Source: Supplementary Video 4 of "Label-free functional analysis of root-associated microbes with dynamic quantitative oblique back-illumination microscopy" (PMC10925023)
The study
The authors use a label-free 3D quantitative phase method (qOBM) and its dynamic version (DqOBM) to study nitrogen-fixing bacteria in culture and in plant roots.

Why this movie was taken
It accompanies a figure panel of the root cap of an Arabidopsis thaliana (Columbia wild type) primary root inoculated with the bacterium Rahnella aquatilis; the roots were uncut and the results describe imaging 7 days after inoculation. The match to the panel comes from the text, as the caption gives only the video number. Right: time-lapse qOBM phase images; contrast reflects refractive index (dry mass), with no stain. Left: the DqOBM map for the same field, a single colour-coded summary of how strongly each pixel's phase fluctuates over the recording (blue low, red high; labelled 'activity'); it does not identify what is moving. Stated acquisition is 600 images at 8 Hz (75 s), playback 30 frames per second; no clock is printed, and many file frames are repeats, so time per frame is unsure. Scale bar 100 µm.

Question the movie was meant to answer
Is there movement in the inoculated root cap, where is it, and what does it look like?

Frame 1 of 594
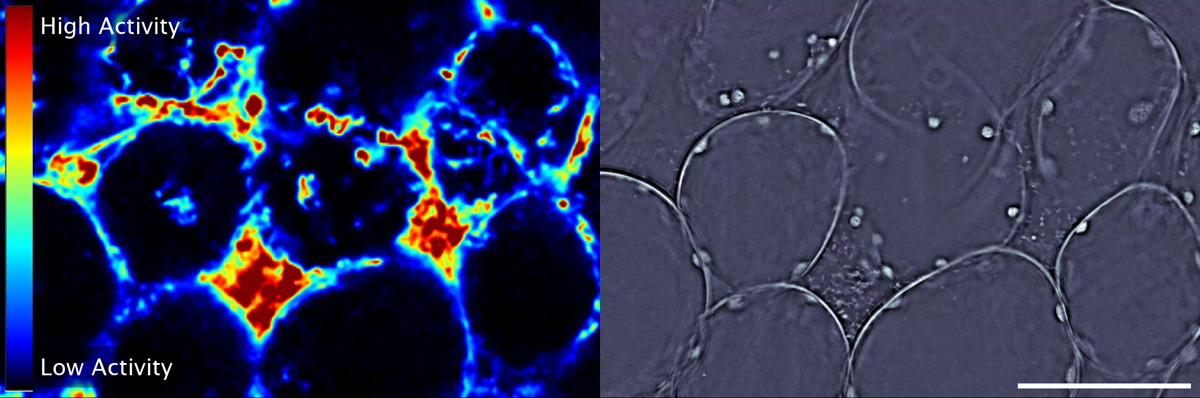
The root cap sheathes the root tip, protecting the meristem, sensing gravity through dense amyloplasts, and releasing mucilage and border-like cells that nourish microbes. Rahnella aquatilis, a motile, rod-shaped nitrogen fixer, can colonise such niches, and the recording asks where anything in this inoculated cap moves, and how.

The plant cells look turgid and highly vacuolated: thin, dense walls bow around broad, nearly featureless interiors, as expected if watery vacuole pushes cytoplasm into a thin peripheral layer. Many are close to 100 µm across, unusually large for Arabidopsis root cap cells, so their exact identity is uncertain. Round or lens-shaped bodies of roughly 5–6 µm, many pressed against the walls, are probably plastids, possibly amyloplasts; their high refractive index signals concentrated dry mass.

Where rounded cells meet, the corners between them hold crowds of much smaller granules and short rods a few micrometres long. Their size and extracellular-looking position suggest bacteria, though cell debris or cytoplasm out of the focal plane could look similar. The activity map, which already summarises the whole recording, peaks in these corners and stays low across most vacuoles, with a few patches inside cells. One still frame cannot separate swimming, Brownian jiggling and cytoplasmic streaming.

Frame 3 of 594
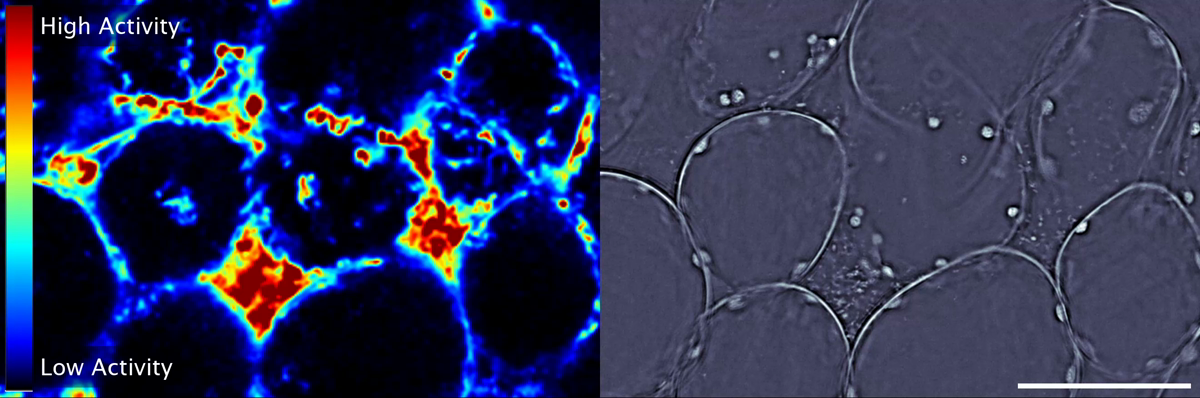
The granules and short rods packed in the corners between plant cells are the part of the root cap that changes here. In the largest cluster their fine pattern rearranges slightly, while the neighbouring walls and the plastid-like bodies pressed against them hold still. The particles are therefore shifting locally, not being carried along by a drifting root.

No particle makes a clear directed run. If each frame is one exposure at 8 Hz, only about a quarter of a second has passed. A freely swimming bacterium at a typical 20 µm/s would cover roughly 5 µm in that time, whereas Brownian motion in water would move a micrometre-sized body by roughly 0.7 µm. Small jostling thus fits thermal motion, or cells held back by crowding, mucilage or attachment, and does not yet show swimming.

Inside the large vacuolated cell, a tiny granular body changes its outline while staying nearly in place, probably by tumbling or moving slightly through focus.

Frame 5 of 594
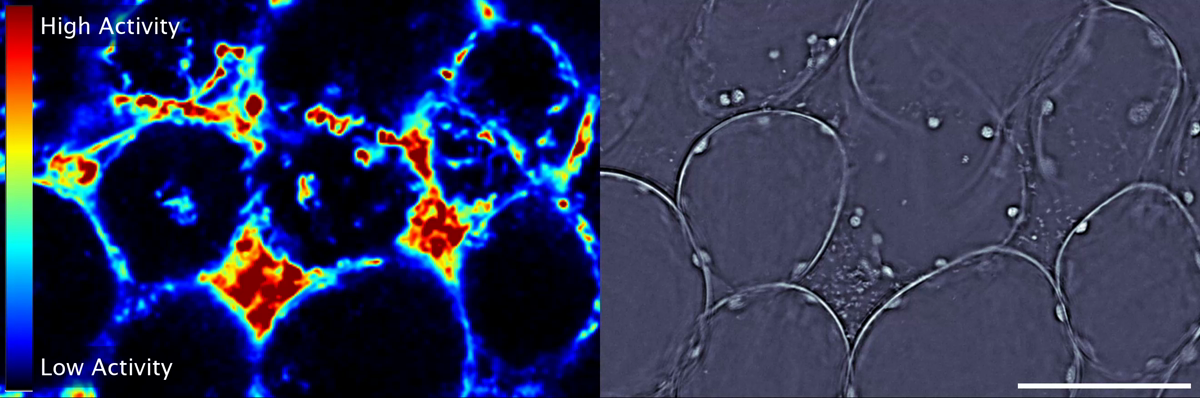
The particles between the root cap cells keep jostling without going anywhere: granules in both wall corners shift slightly, and none makes a clear run. Some short rods resting along or at an angle to the side wall of the large vacuolated cell hold their positions while nearby granules change. Those rods are probably bacteria attached to the wall or caught in mucilage, though bits of wall debris would also stay put.

Within the outline of that large cell, the small cluster of granules rearranges on the spot, which fits the tumbling suggested earlier. This cluster and a fainter speck deeper in the cell each coincide with an isolated patch of high activity. Those patches therefore probably record small bodies rotating or wandering through watery space over the whole recording, rather than metabolic activity of the vacuole. Whether they are vacuolar inclusions or microbes cannot be told. The plastid-like bodies and walls remain still.

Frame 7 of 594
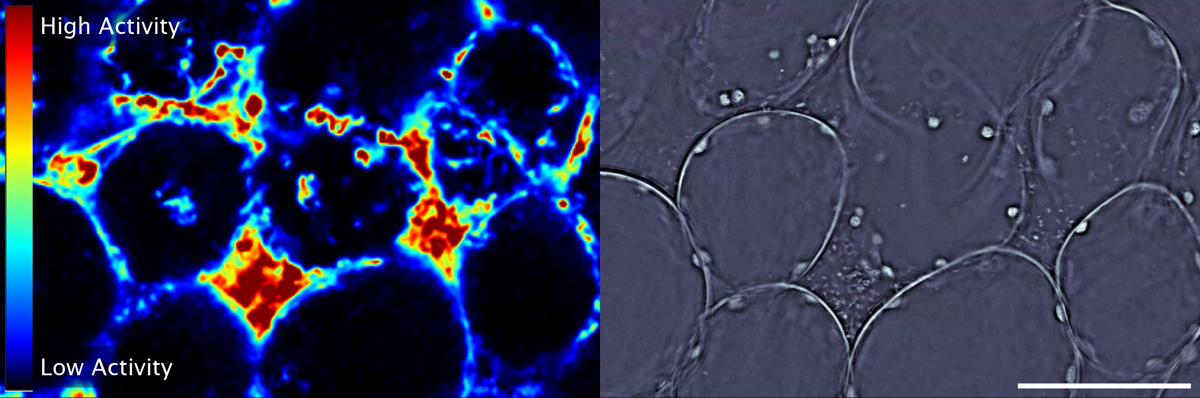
The particles in the root cap are still jostling, nearly in place. In the smaller wall corner, granules and short rods shift or change contrast from one exposure to the next. The brightest granule varies in contrast by about a tenth and has crept about a micrometre since the first frame, as a small body would if it rocked or bobbed through focus. The rods along the neighbouring side wall keep their positions and angles. That is only weak support for attachment, because a free rod a few micrometres long would turn by only some 15–20 degrees in under a second.

Inside the large vacuolated cell, the granular cluster again changes outline on the spot. The fainter speck moves about 2 µm away from the upper wall in two exposures and about 3 µm in all, a longer step than the cluster takes. Independent movements like these fit bodies loosely suspended in fluid better than cytoplasmic streaming, which would tend to carry neighbours along a shared track. Over so short an interval they cannot rule out slow active motion. The walls and plastid-like bodies show no clear movement.

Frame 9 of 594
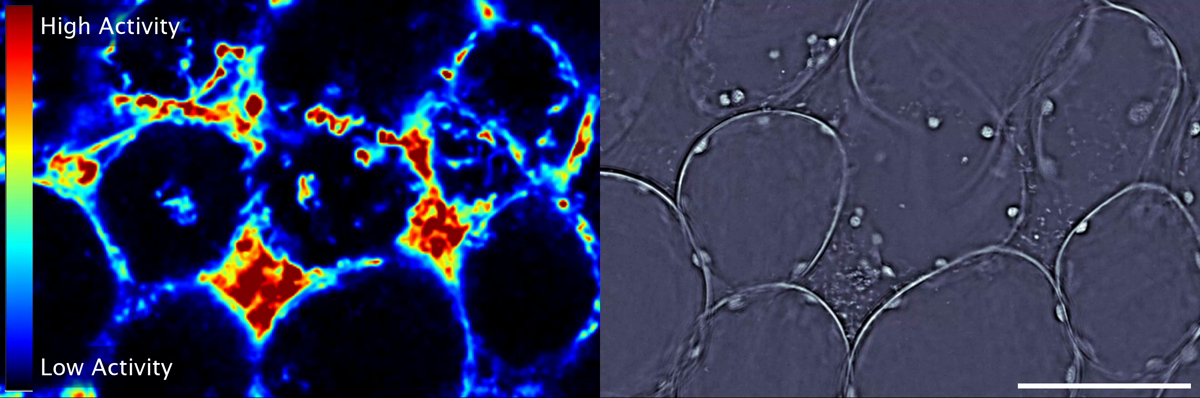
The largest wall corner seems to hold two populations: a compact clump of granules beside a plastid-like body, and looser particles filling the space toward the corner's narrow end. The clump keeps its place and overall extent while its fine grain changes, whereas the looser granules and short rods alter their pattern without any net flow. A clump that flickers but does not disperse would fit bacteria packed in a small colony, perhaps held by mucilage or their own matrix. A knot of plant cytoplasm or debris could look the same, and nothing here shows growth or division.

In the smaller corner, the brightest granule has sharpened almost in place, consistent with bobbing through focus or with a rod tilting toward the line of sight. In the neighbouring cell along the upper wall, a bright speck near a group of plastid-like bodies has been visible since the start and has wandered about 3 µm, so the large cell is not the only one holding loose bodies. The walls and plastid-like bodies stay still.

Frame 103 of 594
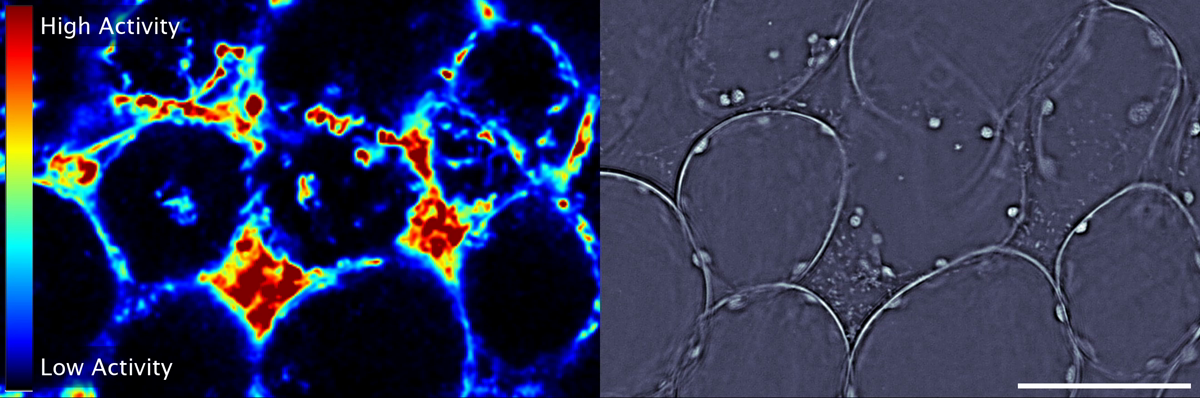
The two loose bodies in the large vacuolated cell have travelled while nearby walls and plastid-like bodies stayed put. The granular cluster has shifted about 8 µm and the fainter speck about 16 µm, both toward the upper wall. The elongated activity patch around the speck matches its path. If every frame is one exposure, about 12 s have passed, and free diffusion would typically move a micrometre-sized body only about 4–5 µm. Slow flow in the fluid, perhaps driven by nearby cytoplasmic streaming, is therefore plausible. The shared direction weakens my earlier preference for independent wandering, though two bodies are a small sample.

In the smaller wall corner, the brightest granule has shifted about 5 µm, dimmed and become elongated, so it was probably a rod seen nearly end-on that has tilted over. Beside the side wall, the most conspicuous rod has pivoted through more than a right angle while its centre moved only about a micrometre or two. It is therefore not rigidly fixed; it may be tethered or merely hemmed in, and thermal rotation of a free rod could reach such an angle. A fainter group of rods lower on the wall has faded. The clump in the largest corner persists, as a trapped colony or a cytoplasmic knot would.

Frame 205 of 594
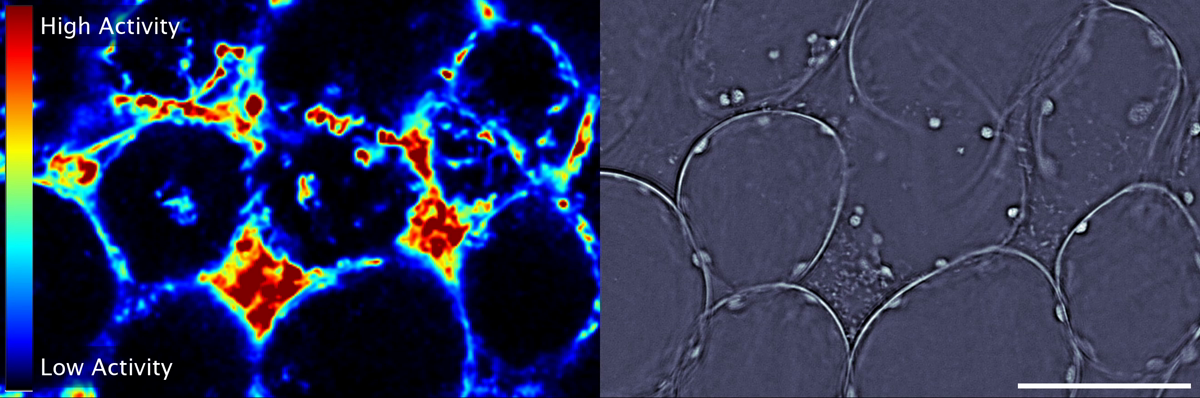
The two loose bodies in the large vacuolated cell went on toward the upper wall and then turned back. The faint speck climbed about 3 µm further by roughly frame 118, and the cluster stayed near its highest point until then; both then retreated, the speck by about 8 µm and the cluster by up to 4 µm. The speck has also dimmed, probably slipping out of focus. Because both reversed at about the same time, a weak flow that changes direction remains plausible. Over a second or two, though, their steps look independent, so Brownian wandering of two bodies could also coincide by chance.

In the largest wall corner, the granules look less tightly gathered beside the plastid-like body and more spread across the space. The clump is therefore looser than a firmly bound colony would be, and its members probably exchange with their surroundings. Particles in both corners have rearranged without emptying them, as confined bacteria or suspended debris would. The walls and most plastid-like bodies hold still, so the root itself is not drifting.

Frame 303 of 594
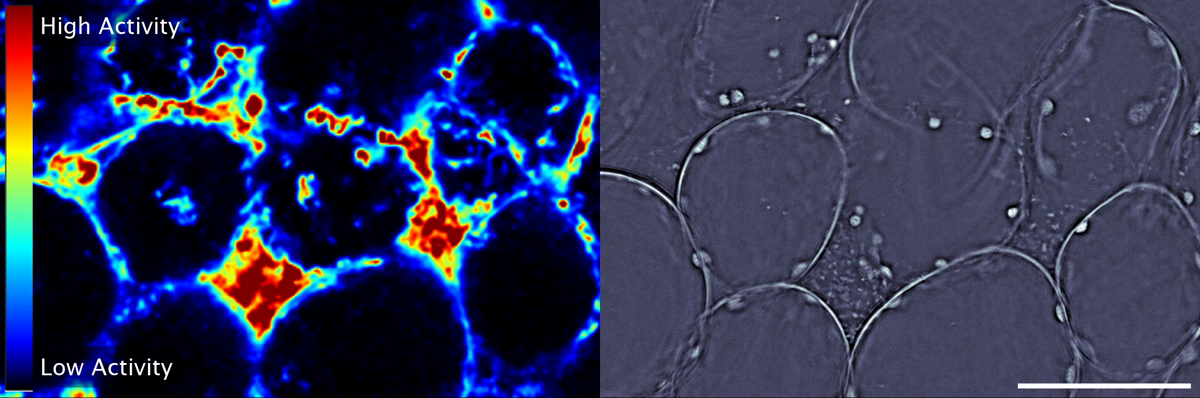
Fluid in other root cap cells also carries loose bodies. In the rounded, vacuolated cell beside the largest wall corner, only faint specks had shown earlier; from about frame 215 two or three brighter ones lie near its middle and wander slowly, at most a few micrometres in a second and without a directed run. Their position matches the isolated activity patch in this cell, so that patch probably records small bodies wandering into and through focus. In the cell beyond the side wall, a brighter body sharpened near the centre around frames 255–260, with no path from the wall, and has since jiggled there beside a fainter one. Sharpening on the spot suggests entry into focus rather than bacteria crossing a wall, but identity stays open. In the large cell, the granular cluster blurred into a faint ring around frames 260–270 and stayed close by, so it left focus and not the cell.

Outside, the largest corner stays full of granules and short rods in a new arrangement, with no net outflow. A rod just outside the rounded cell's upper wall has kept its place and angle since the first frame while nearby particles flicker, the strongest case so far for attachment. The walls and most plastid-like bodies remain still.

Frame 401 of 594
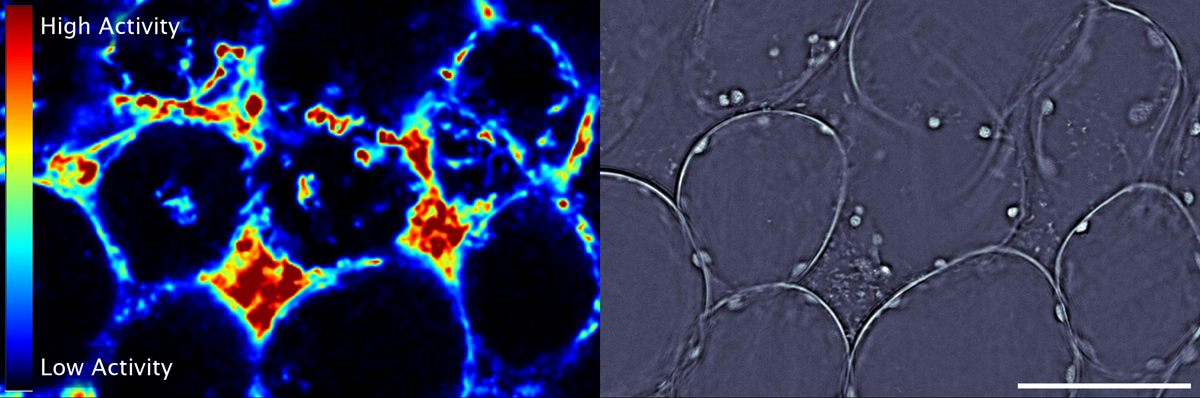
Rods in the smaller corner turn in three dimensions. Beside the plastid-like body at the foot of the side wall, a rod lying flat at about frame 342 shrinks to a compact, bright dot by frame 356, then lengthens again by frame 380 and lies slanted now, having moved only about 4 µm. A second, higher on the wall, brightens to a compact spot and then fades. Many bright granules are therefore probably rods seen end-on, which strengthens the bacterial reading. Turning over a few seconds without travel fits thermal rotation or a loose tether and does not show swimming.

In the large vacuolated cell, a faint speck within the isolated activity patch sharpened around frames 387–393 and has blurred again, as a body bobbing through focus would. One of the rounded cell's specks is still distinct and hardly moves for about a second, while its companions have faded. Two bright bodies jiggle in the cell beyond the side wall.

The largest corner has granules gathered again beside its plastid-like body, so the earlier loosening was probably temporary. The walls hold still, but one plastid-like body near the upper end of the side wall has crept about 0.7 µm since frame 303. No sustained swimming is evident.

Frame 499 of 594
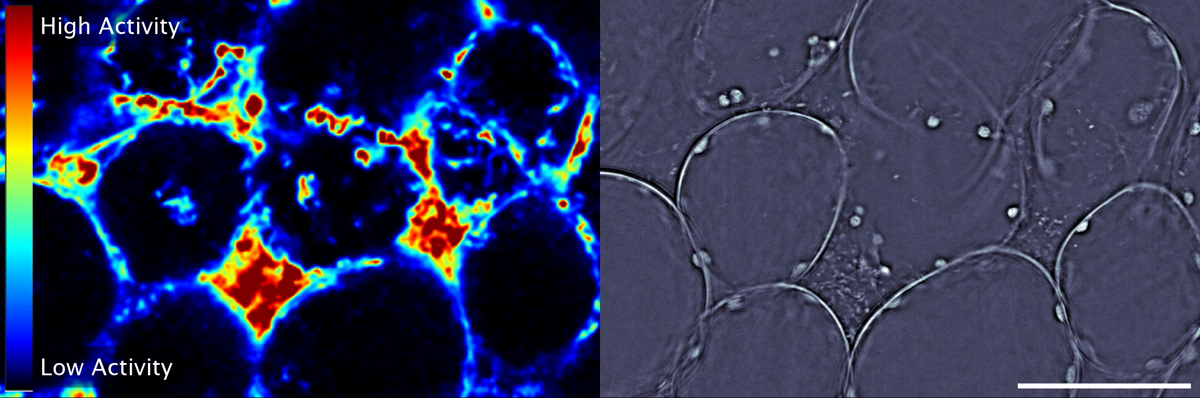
The root cap's extracellular corners and vacuoles keep exchanging particles through the focal plane, with no sign of net transport. In the large vacuolated cell, two specks about 16 µm apart have become distinct in or beside the isolated activity patch, both from about frames 437–454. Over about two seconds (if each frame is one exposure) both flicker, yet each stays within about 2 µm, as Brownian bodies bobbing in watery sap would. They are probably not the earlier pair, because a faint out-of-focus ring still lies close to where the granular cluster blurred; the upper speck may be the one seen around frame 390. Repeated occupancy of one small region probably means that the bodies are confined or only weakly stirred, and argues against steady flow. Bright bodies also keep jiggling in the cell beyond the side wall.

In the largest corner, the arrangement of granules is wholly new, but those beside the plastid-like body are about as concentrated as before. Granules and short rods in the smaller corner are sharper but do not run. The plant walls remain still, whereas a few plastid-like bodies have crept: one near the upper end of the side wall lies about 1.5 µm from its starting place, which slow cytoskeletal tugging could explain.

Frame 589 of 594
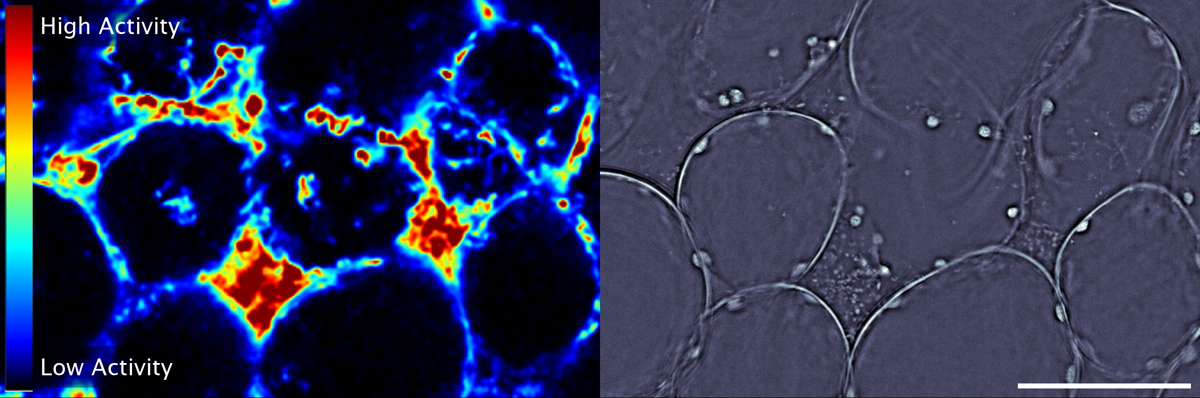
The loose bodies in the root cap are still wandering locally. In the large vacuolated cell, one faint speck lies within about 7 µm of the brighter earlier speck and still in or beside the same activity patch, so that patch probably records one or more bodies confined or weakly stirred in watery sap. A second faint speck has appeared lower in this cell since about frame 555, and specks are again distinct in the rounded cell and in the cell beyond the side wall. Outside, small bright bodies are again distinct along the upper side wall, and particles in both corners have rearranged without emptying them, as loosely held bacteria or debris would.

From about frame 573 the specks and corner granules all hold the same pattern. Independent Brownian particles would not stop together, so these are repeated images, not an arrest. Before then the corner pattern changed at every step, so the repeats are confined to the end and leave the earlier timings plausible.

The movie thus shows motion concentrated in the intercellular corners, with small inclusions moving in several cells and a few plastid-like bodies creeping 1–2 µm, against still walls. It neither demonstrates swimming nor identifies the particles as Rahnella.

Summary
The turgid, vacuolated root cap cells form a stable scaffold, and small particles move in the fluid spaces between and within them. From frame 1, granules and short rods crowded the corners where rounded cells meet. They jostled over frames 1–9 and kept rearranging through frame 572 without emptying the corners; if each frame is one exposure at 8 Hz, the fine pattern loses half its similarity in about 0.6 s. Individual rods turned without travelling far: one beside a side wall pivoted by roughly 130 degrees over frames 9–85, and another tipped end-on and flat again over frames 342–380. One rod outside the rounded cell's upper wall kept its place and angle throughout.

In one large cell, two loose bodies shifted about 8 and 16 µm toward the upper wall by frame 103, turned back together after about frame 118, then left focus. At least three other cells also held wandering specks. A few plastid-like bodies crept 1–2 µm. The images repeat only from about frame 573, so the nominal 75 s remains plausible, though no clock confirms it.

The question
Yes, this movie shows movement in the inoculated root cap, and clearly shows where it is: mainly the wall corners and narrow spaces beside cells, with isolated spots inside cells. Frames 1–9 show local jostling, frames 103, 205, 303, 401 and 499 show rearrangement, and the kymograph shows meandering rather than net flow. What it looks like is answered partly: wandering, pivoting, flickering and bobbing through focus, with at least one rod held at a wall and no streaks of the kind sustained swimming would leave. The movie does not show whether the particles are alive or are Rahnella, because it is unlabelled and includes no uninoculated root.

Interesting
First, rods seem to range from held, through pivoting in place, to loose. This could reflect attachment by an end, patches of viscous mucilage, or plain thermal rotation; I am fairly sure of the pattern, not the cause. The larger rods appear about 4–6 µm long, including optical blur, whereas one R. aquatilis strain measured 1–1.5 µm by electron microscopy (PMC10303775), so identity needs care. Tracking fluorescent Rahnella beside killed or flagella-less cells, with uninoculated controls, would test both.

Second, loose bodies wander inside several cells yet repeatedly occupy the same regions. They could be vacuolar inclusions, or microbes in dead cells; their movement is certain, their compartment is not. The joint turn of two bodies hints at weak, reversing stirring. Vacuole and viability dyes with 3D imaging would separate the first two, and actin inhibition would test for streaming-driven stirring.

Third, several plastid-like bodies overlap high-activity patches and crept 1–2 µm, mostly after frame 303, while others pressed to walls stayed within about 0.1 µm. Cytoskeletal tugging is possible; dense bodies may also score highly for tiny movements, so high activity does not by itself mean microbes. A plastid marker, iodine staining for starch, and actin inhibition would help.

